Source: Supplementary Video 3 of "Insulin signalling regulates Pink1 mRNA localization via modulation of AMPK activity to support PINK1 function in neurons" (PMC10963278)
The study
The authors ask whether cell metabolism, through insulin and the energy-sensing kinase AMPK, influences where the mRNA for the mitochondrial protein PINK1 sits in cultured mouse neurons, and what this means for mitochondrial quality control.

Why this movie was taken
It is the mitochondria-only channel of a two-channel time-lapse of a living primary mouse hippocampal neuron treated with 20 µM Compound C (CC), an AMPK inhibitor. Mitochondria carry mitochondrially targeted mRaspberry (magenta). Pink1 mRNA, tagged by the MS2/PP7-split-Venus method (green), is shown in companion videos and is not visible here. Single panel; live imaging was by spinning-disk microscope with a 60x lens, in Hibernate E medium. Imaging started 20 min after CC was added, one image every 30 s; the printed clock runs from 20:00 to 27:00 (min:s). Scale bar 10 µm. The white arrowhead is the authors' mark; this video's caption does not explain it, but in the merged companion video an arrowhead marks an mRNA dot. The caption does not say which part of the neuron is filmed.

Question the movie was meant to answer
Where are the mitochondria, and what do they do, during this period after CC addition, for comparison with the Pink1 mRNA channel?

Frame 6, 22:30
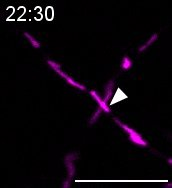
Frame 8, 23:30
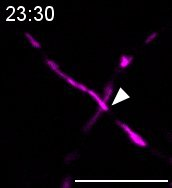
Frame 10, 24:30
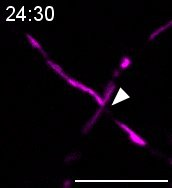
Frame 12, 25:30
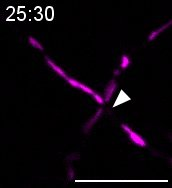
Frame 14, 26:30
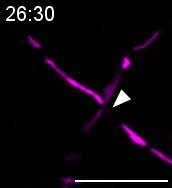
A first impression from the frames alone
The mitochondrion withdraws from the marked site, so the mRNA and organelle separate by organelle movement. Frames: the tip beside the arrowhead holds its place to 23:00, then draws back by roughly 1 µm in steps to 25:30 and does not return by 27:00. The earlier notes, read with the companion mRNA channel, place the Pink1 dot at the original tip position throughout. The usual picture of losing a tether is a dot drifting off a parked organelle. Here the organelle leaves and the dot appears held by something else. Inference: a weakened mitochondrial tether may only show when the organelle moves, or a second anchor may outcompete it. This is one dot, and other dots stayed on the same mitochondrion.

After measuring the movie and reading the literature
One mRNA dot exposed as a mitochondrion slides
In the paper's one filmed example of an mRNA "leaving" a mitochondrion, it was mainly the mitochondrion that slid away, by about 1 µm, while the mRNA dot stayed nearly still; whether the drug or a second anchor is responsible cannot be tested here.

Two tests that the wider claim needs cannot be run: there is no untreated movie, so drug dependence is unknown, and no endosome or ER marker, so an anchor is unknown. A third test came out against it: apart from the marked dot, mRNA on this neurite gains overlap with mitochondria during the movie (0.46 in frames 4-7, 0.67 in frames 12-15; higher in 15 of 15 settings).

What is seen concerns one dot in one neuron. Neurons carry Pink1 mRNA on mitochondria, and the paper argues that inhibiting AMPK releases it. This cell is its live example (Fig. 1d, Videos 1-3). The first reader noticed that the mitochondrion seems to leave, not the mRNA, and the pixels agree. The tip stays at 11.62 ± 0.09 µm to 23:00 and lies at 10.51 ± 0.10 µm from 25:30; the dot moves 0.2 µm the other way. About 85% of this separation is organelle movement. The shift holds in 16 of 16 measuring settings. Drift is negligible, neighbouring mitochondria hold still and the brightness pattern of the end segment shifts by 0.85 µm. That is less than the tip's 1.1 µm, and the signal's centroid is noisy by about 0.2 µm, so the slide is best given as 0.9-1.1 µm.

The mover is a short end mitochondrion. The gap behind it closes at 23:30, as the withdrawal begins, so meeting or fusing with its neighbour is a plain reason for it to slide. The paper finds mitochondrial motility unchanged by Compound C.

The dot's stillness does not by itself show an anchor. It wanders by 0.11 µm, like three other dots (0.10-0.16 µm), and most axonal RNA granules are static or oscillatory over minutes. Part of it lay beyond the tip already at frame 4, so it may never have been firmly bound. An apparent case of an inner dot moving against the segment was dropped because two tracks merged. A right-hand event is mixed and is not counted.

The paper's evidence for release rests on populations of cells (Figs 1 and 5, Extended Data Figs 1 and 7), and nothing here contradicts it. What is left as new is narrow: the pictured example should be read as a mitochondrion moving away from one dot. The passages read do not say so, and the original co-transport paper could not be opened. The deciding test is to score which partner moves in many separations, with and without inhibitor, with an endosome marker.

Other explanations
1. Never bound, a bystander overlapping the tip: about 30%. For: at f4 one lobe already lies off the mitochondrion (11.8 µm, magenta 34); the other dots' overlap does not fall. Against: strong overlap in most of f1-7 (0.5-0.93).
2. A second anchor (late endosome, ER, cytoskeleton) holds the dot: about 15%. For: it stays near 11.5 µm for 7 min; Pink1 mRNA rises at late endosomes after CC in the paper. Against: no marker; it is no stiller than three other dots, and a large slow particle would look the same.
3. The mRNA moved off a parked organelle. Rejected for this dot (0.2 versus 1.1 µm). It may occur elsewhere: dots at 8.8-10.2 µm in f1 give way to dots at 7.5-8.7 µm in or over the gap by f4-7 while the end segment is still, but identities over 30 s are not certain.
4. Drift, focus or bleaching: rejected.
5. Compound C caused the slide: disfavoured, motility unchanged by CC in the paper; other thin ends here also extend and withdraw by over 1 µm. Not tested in this cell.

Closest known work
Nearest opened: PMC10963278 (source). Same event pictured; reports net dissociation, unchanged motility and late-endosome gain. New here: only that the organelle made about 85% of this one separation.
PMC6333918 (opened): most axonal RNA granules are static or oscillatory over 2 min; late endosomes carrying RNA pause at mitochondria. Gives an ordinary reason for a still dot; different labelling, Xenopus axons, no AMPK.
PMC9481926 (opened in passages): Cox7c mRNA scored as moving or static with axonal mitochondria; no scoring of which partner leaves in the passages read.
PMC12858718 (review citing the source paper, opened in passages): release on AMPK inhibition, then near endolysosomes; no organelle withdrawal in the passages read.
Search abstracts only: PMC5563073 (RNA granules dock at axon branch sites), PMC6890474 and PMC11156585 (mRNA on lysosomes).
PMC9081165 (original Pink1 co-transport paper): tried, not available; it may hold comparable events.

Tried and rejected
Drift, focus and bleaching. Loss of mRNA from the dot (fades with the field). Unusual stillness of the dot (same as three reference dots). General dissociation in this field (the other dots' overlap rises). Inner dot moving against the sliding segment: it goes 8.4 to 9.2 µm over f8-12, but two tracks started on different dots merged by f10, so identity is unsafe and this is withdrawn as support. Right-hand mitochondrion as a second case: a faint extension vanishes at f4, but the dot itself shifts from about 18.9 to 18.3 µm by f5, so it is mixed. Literature searches for mRNA left behind by a moving mitochondrion found no report.

